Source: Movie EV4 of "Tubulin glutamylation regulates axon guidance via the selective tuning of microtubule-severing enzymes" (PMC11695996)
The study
The authors use zebrafish embryos and larvae, and mouse cortical neurons, to ask whether tubulin polyglutamylation by the enzymes TTLL6 and TTLL11 bears on the microtubule-severing proteins p60-katanin and spastin in developing motor axons.

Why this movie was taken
It looks at microtubule plus ends in single, dorsally projecting spinal motor axons of living, anaesthetised 52-hpf Tg(Mnx1:GAL4; UAS:EB3-GFP) larvae. EB3-GFP, expressed in a mosaic of motor neurons and shown in greyscale, marks growing microtubule plus ends as moving spots (comets). Three panels, left to right: control morpholino (MOCtl); a low dose of p60-katanin morpholino (MOp60Kat/1.3 pmol, partial knockdown); the same p60-katanin morpholino plus mouse TTLL6 mRNA. Each panel is a different larva. Spinning-disk confocal, projections of 10 planes 0.8 µm apart, one every 4 s, recorded over 5 min; playback 15 frames per second. Scale bar 10 µm. No clock is printed; the right panel is blank in the last frame.

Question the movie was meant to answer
How do the number and speed of EB3-GFP comets in these axons compare between the three conditions?

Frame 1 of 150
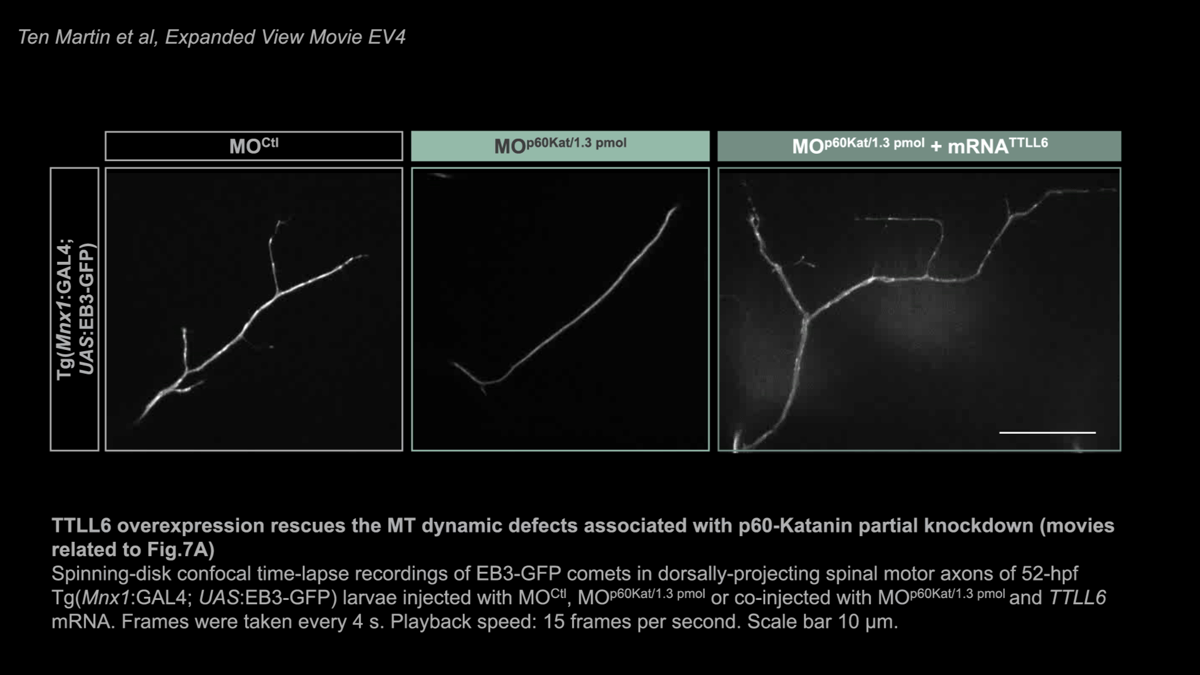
Each panel shows the axon of one spinal motor neuron, whose microtubules serve both as transport tracks and as a scaffold for growth and branching. EB3-GFP binds the freshly added tubulin cap at a growing plus end and leaves when growth stops, so a comet reports polymerisation, not the whole microtubule. p60-katanin cuts microtubules. In other systems the fragments can regrow and so multiply plus ends, while glutamate chains added to tubulin tails by TTLL enzymes tune how strongly severing enzymes act. The test is whether extra TTLL6 can restore plus-end dynamics when katanin is scarce, probably by making the remaining enzyme more effective.

At the start, the control axon carries several side branches and bright streaks along its shaft. The partial-knockdown axon is a single, nearly unbranched process with fairly even signal and few distinct spots. The axon given TTLL6 is extensively branched, with discrete puncta along its thin branches that are candidate comets. EB3-GFP also fills the shafts, probably as soluble or lattice-bound protein, and mosaic expression makes brightness a poor measure between larvae. One still frame cannot separate moving comets from static spots or give speeds, and one axon per condition cannot establish a branching difference.

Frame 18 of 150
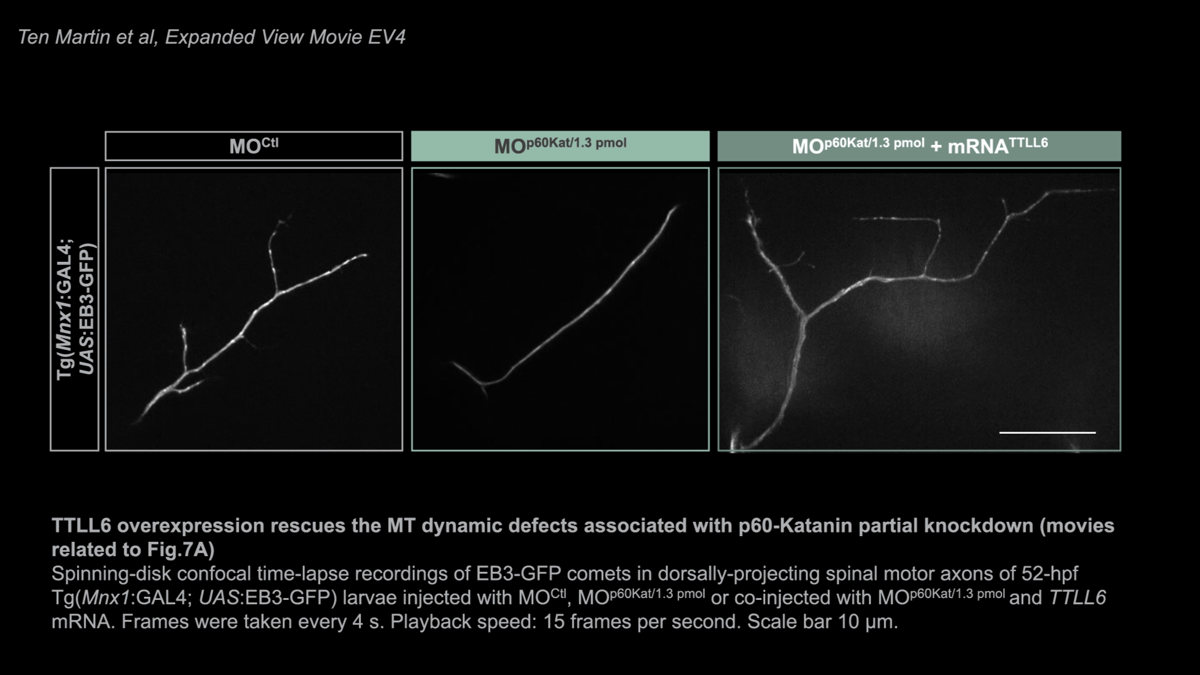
Microtubules grow toward the axon tips in all three larvae, but the growing ends are much sparser after partial katanin loss. Over this first half minute (two video frames fill each time point), about three comets per 10 µm can be followed along the control shaft and the TTLL6 axon, against about one along the knockdown shaft. Nearly all move toward the distal tips at only about 0.03 to 0.05 µm per second. That fits axonal microtubules pointing plus end outward, and it means EB3-GFP segments shift by a micron or so while the shafts keep their shape.

In the control axon, a comet creeps the last half micron to the end of a thin, roughly 4 µm side process at mid-shaft and then vanishes, so the process dims to a faint trace with a bright stub at its base. Losing its growing end explains this as well as retraction would.

In the knockdown axon, faint spots advance along the smooth shaft, so polymerisation has not stopped. In the TTLL6 axon, a small forked side process stays linked to its parent branch by a thin stretch, with a stalled spot fading in one prong.

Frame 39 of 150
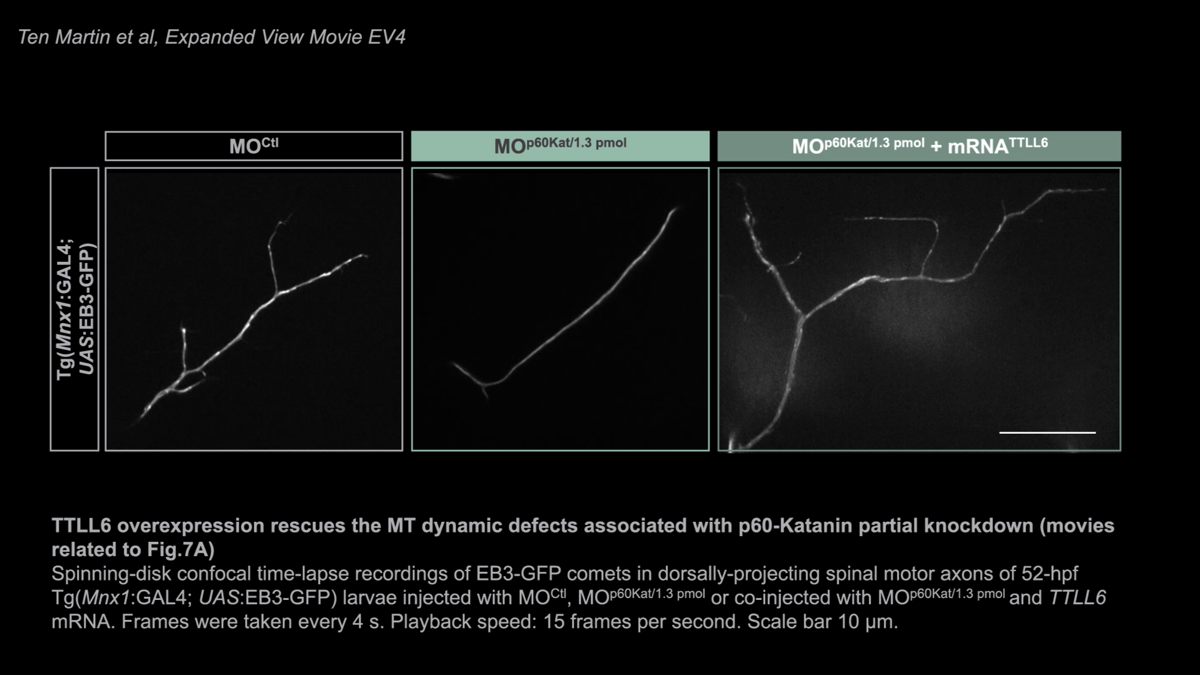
Growing ends now enter the control axon's finest side processes, which shows how microtubules sample a branch from the shaft. Over about 40 s, one comet turns into the thin mid-shaft process, runs about 1 µm and disappears. Another leaves the shaft near the lower branches and is about 1 µm out along a tiny twig by the end. The mid-shaft process therefore still exists and is dim mainly because it holds no growing end for much of the time, although it may also have shortened. The lower side branch carries a train of comets toward the compact spot at its tip, which has been there since the start, so arrivals probably feed it.

In the TTLL6 axon, comets also stream outward, two of them along the small forked process at roughly 0.03 to 0.05 µm per second, while the spot in its other prong goes out. Several caps pass together through the bend of the main branch and make it briefly brighter.

The knockdown axon still has about one followable comet per 10 µm, moving tipward at about 0.04 µm per second against about 0.055 on the control shaft in this interval. Its few ends keep growing, perhaps a little more slowly.

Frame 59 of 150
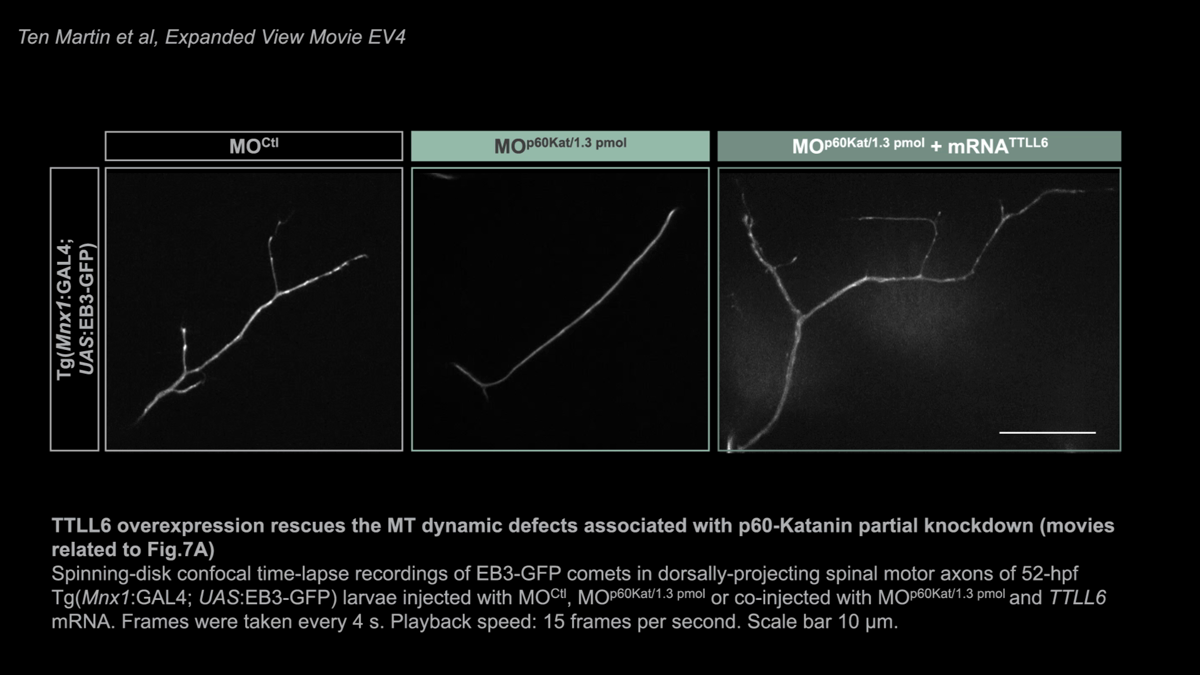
Plus ends keep running outward into the side branches of the control axon, where single comets can be followed for tens of seconds. On its upper branch, one starts part-way up and covers more than 1 µm by the end of the interval; on the lower branch, successive comets climb at about 0.05 µm per second into the tip spot. The comet in the tiny twig reaches its end and disappears, leaving a faint process behind. Each branch is thus supplied with repeated, short-lived growth rather than one long-lived end.

The TTLL6 axon does the same, and it also shows an exception: at the bent branch, one comet runs back about 1.4 µm toward the branch's base. A few backward comets are normal, since 4 to 6% run backward in wild-type zebrafish sensory axons (PMC5397401). Meanwhile another comet leaves the bend along a tiny spur, which lights up as a process that was hardly visible before.

In the knockdown axon, a comet completes a run of about 2.5 µm into the distal end at about 0.035 µm per second, and the tip brightens as it arrives. Growth still reaches the tip there, but few ends carry it.

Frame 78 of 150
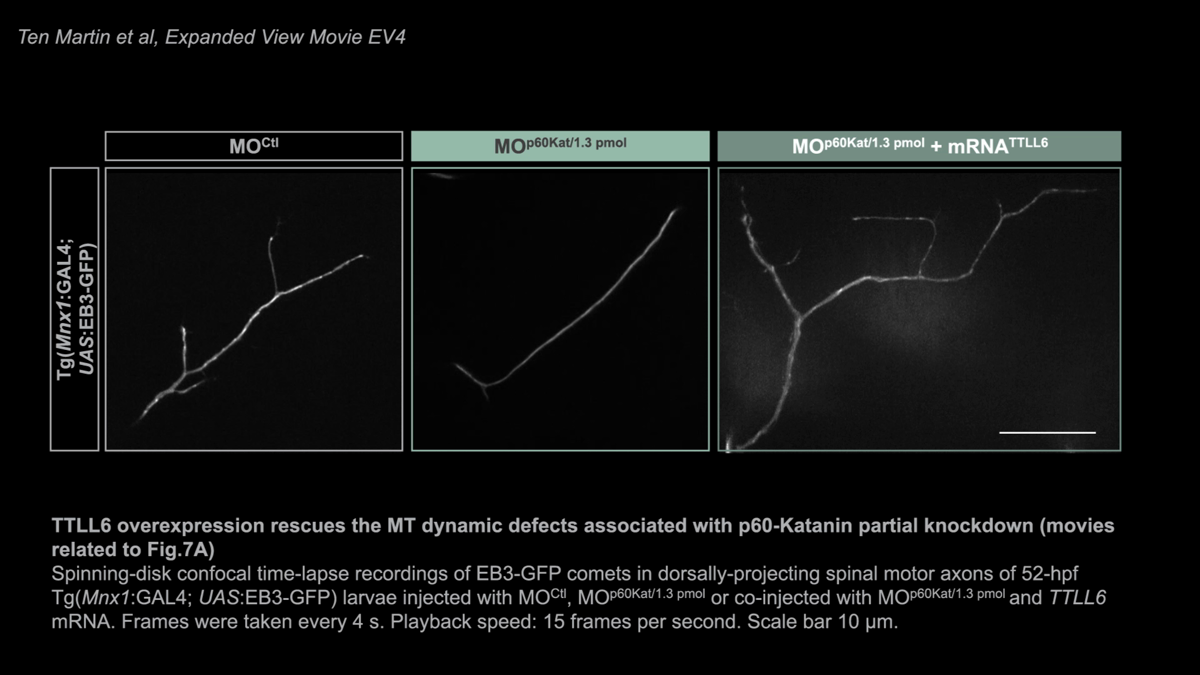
A group of growing ends travels along the TTLL6 axon's thin, bent branch toward its tip. Over about 40 s the bright EB3-GFP cluster advances about 1 µm, at roughly 0.03 µm per second, without stalling, so it is a convoy of slow caps rather than a pool collected at the branch end. The comet in the spur at the bend reaches the spur's end and vanishes, and a cluster in the small forked process does the same at one prong's tip. Both processes then dim, as expected when growing ends stop and shed EB3, with no need for retraction.

In the control axon, several comets reach the lower side branch's tip close together and the spot there becomes brighter, direct support for repeated arrivals maintaining it. Comets also keep running along the distal shaft, where gaps between them make the signal look thinner, and one slows as it nears a bend in the upper branch.

The knockdown axon carries another comet toward its distal end at about 0.035 µm per second. Its tip stays brighter than before the last arrival, so a few ends are still enough to supply it.

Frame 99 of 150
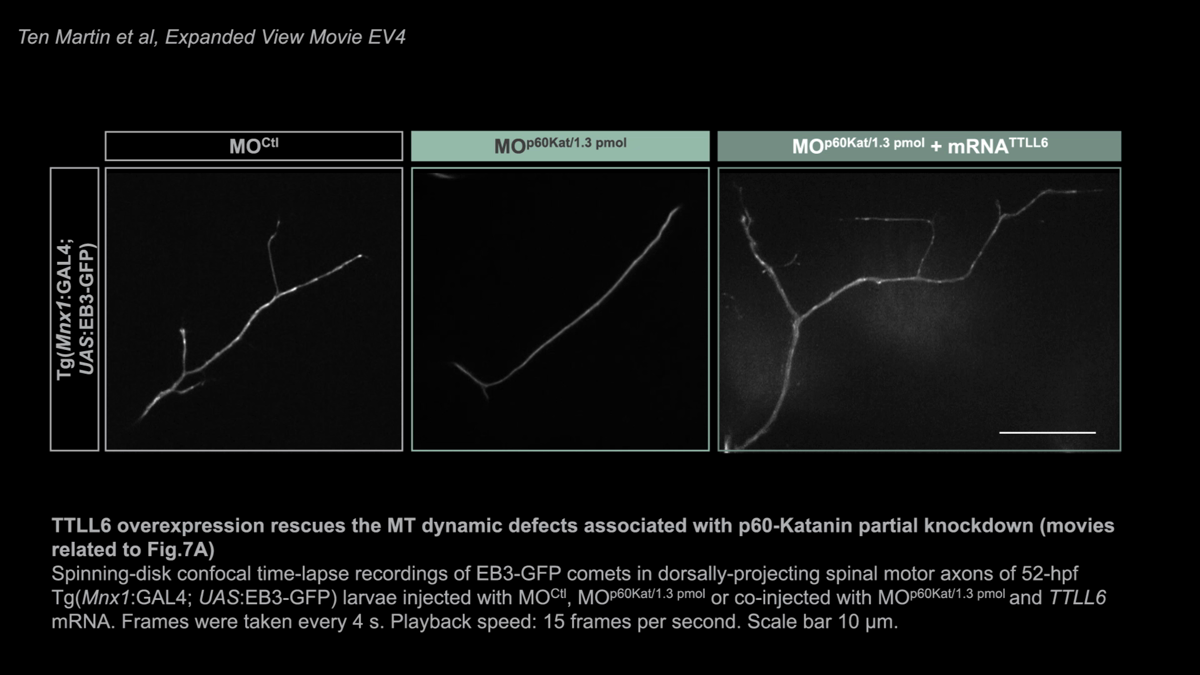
The convoy of growing ends in the TTLL6 axon's bent branch advances almost another micron and then disappears within a few seconds. Its ends probably stopped growing, but the specimen shifts slightly and the branch dims at the same moment, so a change of focus may contribute. Fainter comets then run about 1 µm beyond that point. Comets reached the same place earlier in the recording, so they are entering a thin process that was already there, and the branch need not have lengthened.

In the small forked process, a new comet runs outward and turns into the prong that had gone dark, lighting it again. The prong had therefore lost its growing end, or had shortened, without being lost for good.

In the control axon, comets continue outward along the shaft at about 0.05 µm per second, one enters the tiny twig near the lower branches again, and a bright segment on the lower branch moves back about 1 µm before another advances to the tip, a rare backward run. The knockdown axon carries a few comets tipward at about 0.035 to 0.045 µm per second, one of them approaching its distal end.

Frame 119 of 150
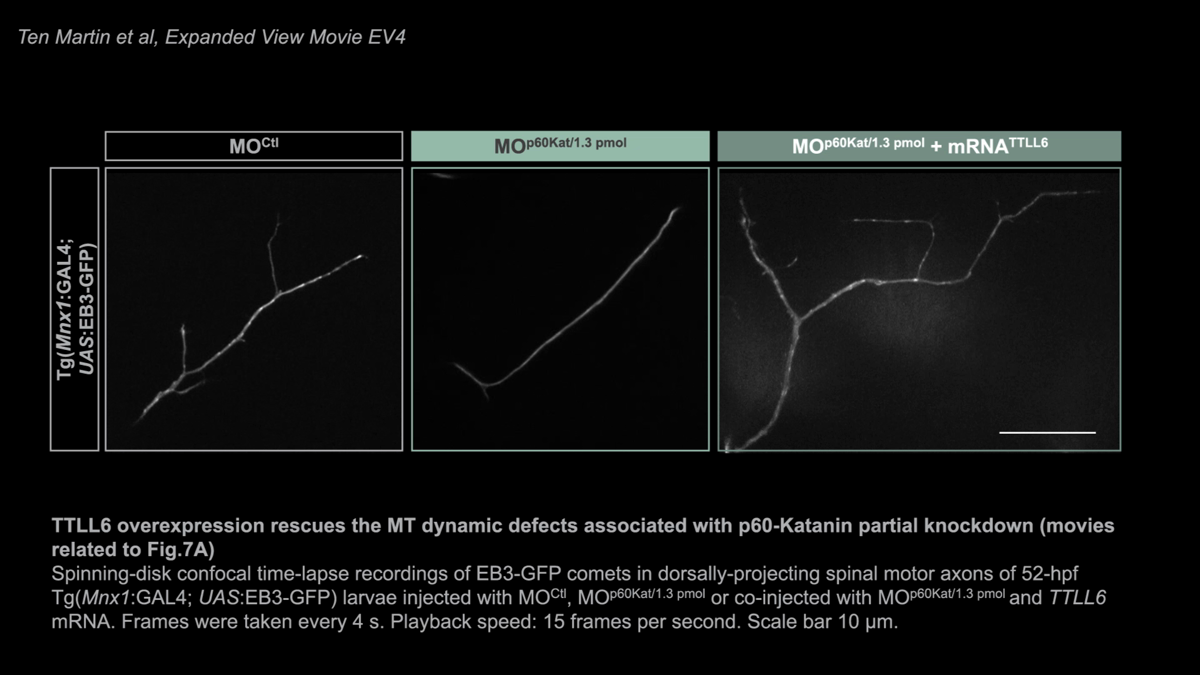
New growing ends start up the TTLL6 axon's bent branch from its base as the faint comets at its far end die out. Parallel tracks leave the compact spot where the branch meets the shaft, so this is entry into the branch, and the signal at the tip falls back by under 1 µm when the last comets there stop. The specimen shifts again late in the interval, so exact tip positions are unsafe. The lit prong of the small forked process darkens once its comet ends, which shows how completely the visibility of such twigs depends on a growing end.

In the control axon, a comet starts into the mid-shaft side process again after well over a minute in which that process was almost invisible. A thin process probably persisted there and is being re-entered, though regrowth along the same path cannot be excluded. One comet leaves the shaft into the upper branch and another runs along the branch further out.

In the knockdown axon, comets still advance tipward at about 0.04 µm per second, at about 1.5 per 10 µm against about 5 on the control and TTLL6 shafts.

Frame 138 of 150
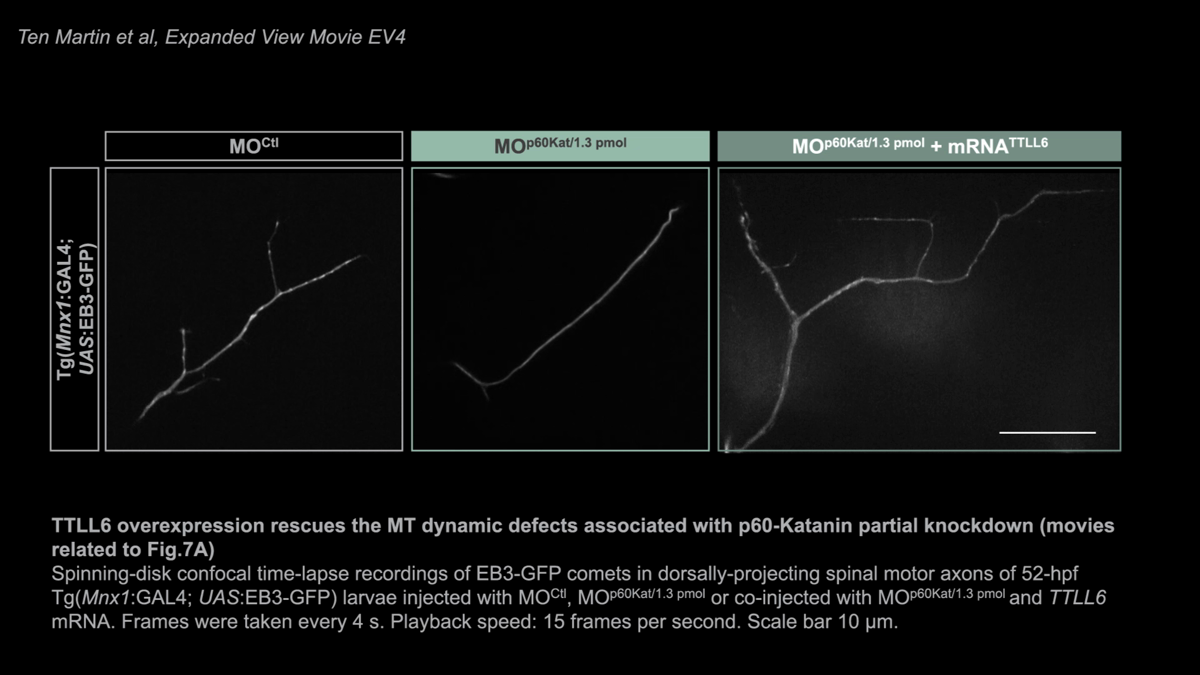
Microtubules in the TTLL6 axon's bent branch grow up its stem as a series of separate comets, at about 0.025 µm per second. That is slower than in the main branch (about 0.04), perhaps because a thin branch offers less tubulin or more obstacles. A faint comet also runs beyond the branch's recent bright end, refilling the thin distal process. In the small forked process, one comet travels backward about 1.5 µm, through the link to the parent branch. The link was there already, and its brightening marks a passing growing end with reversed polarity.

In the control axon, the comet in the mid-shaft process runs about 1 µm and vanishes. Another passes through the lower branch's tip spot into a fine process beyond it, so the spot is not an absolute end point. A new comet climbs the upper branch, and several bunch at mid-shaft.

The knockdown axon's distal end bends into a kink that develops over this interval while its tip stays in place. Comets are still arriving in that axon, the nearest a few microns behind the kink, so no growing end is seen to push on it. Compression from outside, or actin, could equally bend it.

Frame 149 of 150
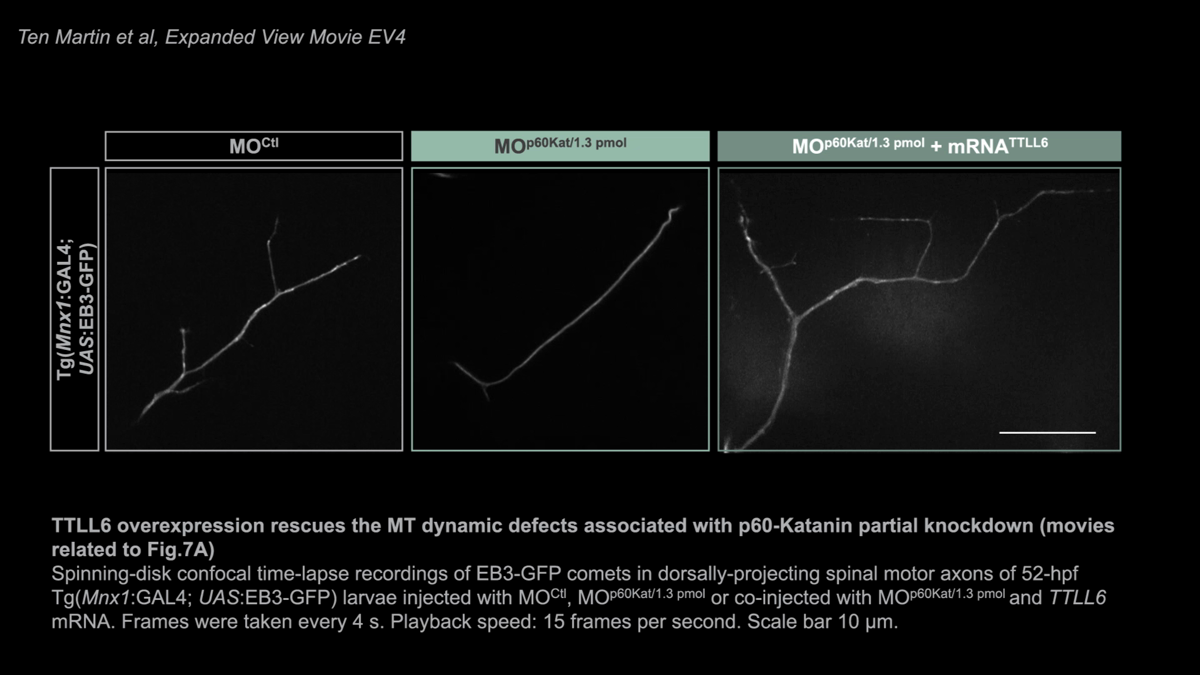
Plus ends keep growing toward the tips to the end of the recording, and dynamic ends remain far denser in the control and TTLL6 axons than after katanin loss alone. Over these last 20 s, comets continue along the TTLL6 axon's bent branch while the faintest ones beyond it stop. A new comet runs outward through the small forked process and reaches its fork, and comets converge into a bright spot on the neighbouring branch. In the control axon, a comet is once more in the mid-shaft process, one climbs the upper branch, and the mid-shaft group moves on. The knockdown axon keeps its kinked end and still shows a couple of slow comets.

Over the whole recording, about 41 comets can be followed along 29 µm of control shaft, about 9 along 32 µm of knockdown axon and about 64 along 47 µm of the TTLL6 axon's main path. This is about 14, 3 and 14 per 10 µm. The faintest comets would be missed on the even knockdown shaft, so 3 is a minimum. Extra TTLL6 thus goes with normal numbers of growing ends in this larva, but one axon per condition cannot prove rescue.

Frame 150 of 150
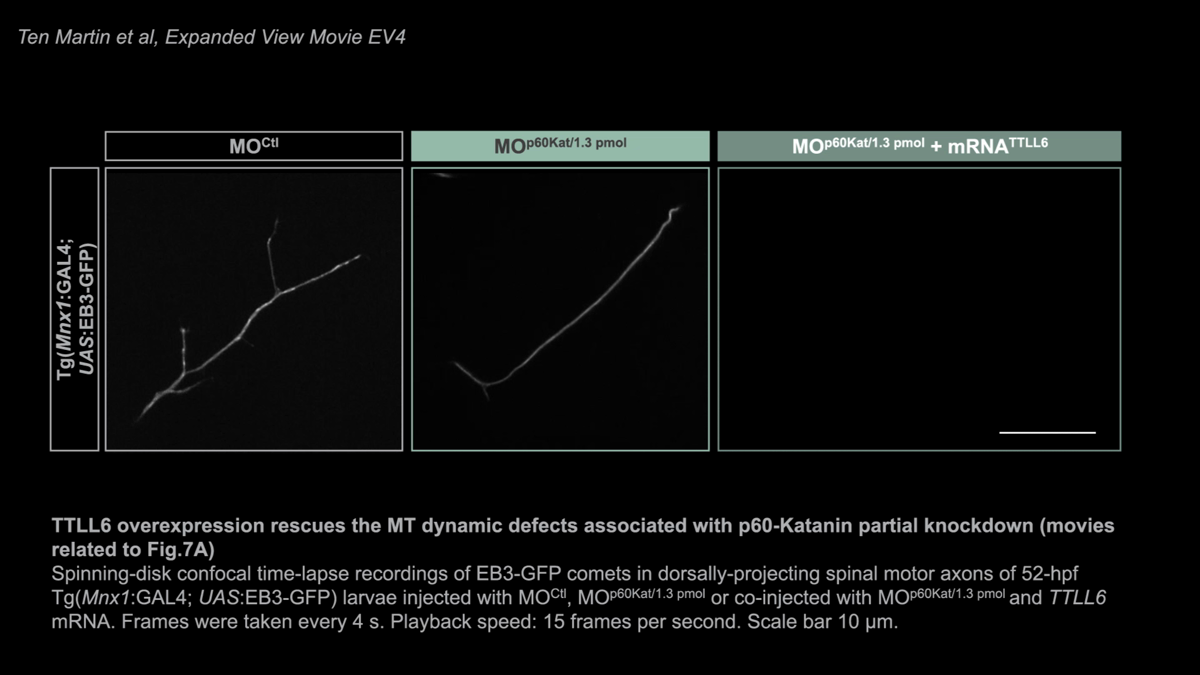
Nothing new can be learned about the TTLL6 axon here: its recording has simply ended, since the axon and its background vanish together within one video frame. This is not a loss of EB3-GFP caps or a collapse of microtubules.

The control axon keeps its shape and branches, with only slight shifts in EB3-GFP brightness along the shaft. That is expected over one step of at most 4 s, because its growing ends move at about 0.05 µm per second and so advance only about 0.2 µm. This is somewhat slower than the mean of 4.6 to 6.8 µm per minute in zebrafish sensory axons (PMC5397401). The partial-knockdown axon is unchanged, its kinked tip included.

Across the movie, growing ends moved toward the tips in all three axons. They were about four times sparser after partial katanin loss and as dense as in the control when TTLL6 was added. Speed differed less: about 0.045 to 0.055 µm per second in the control, 0.035 to 0.045 in the knockdown and 0.04 to 0.05 in the main branches with TTLL6. This is consistent with TTLL6 helping the remaining katanin, but it shows neither severing nor polyglutamylation directly.

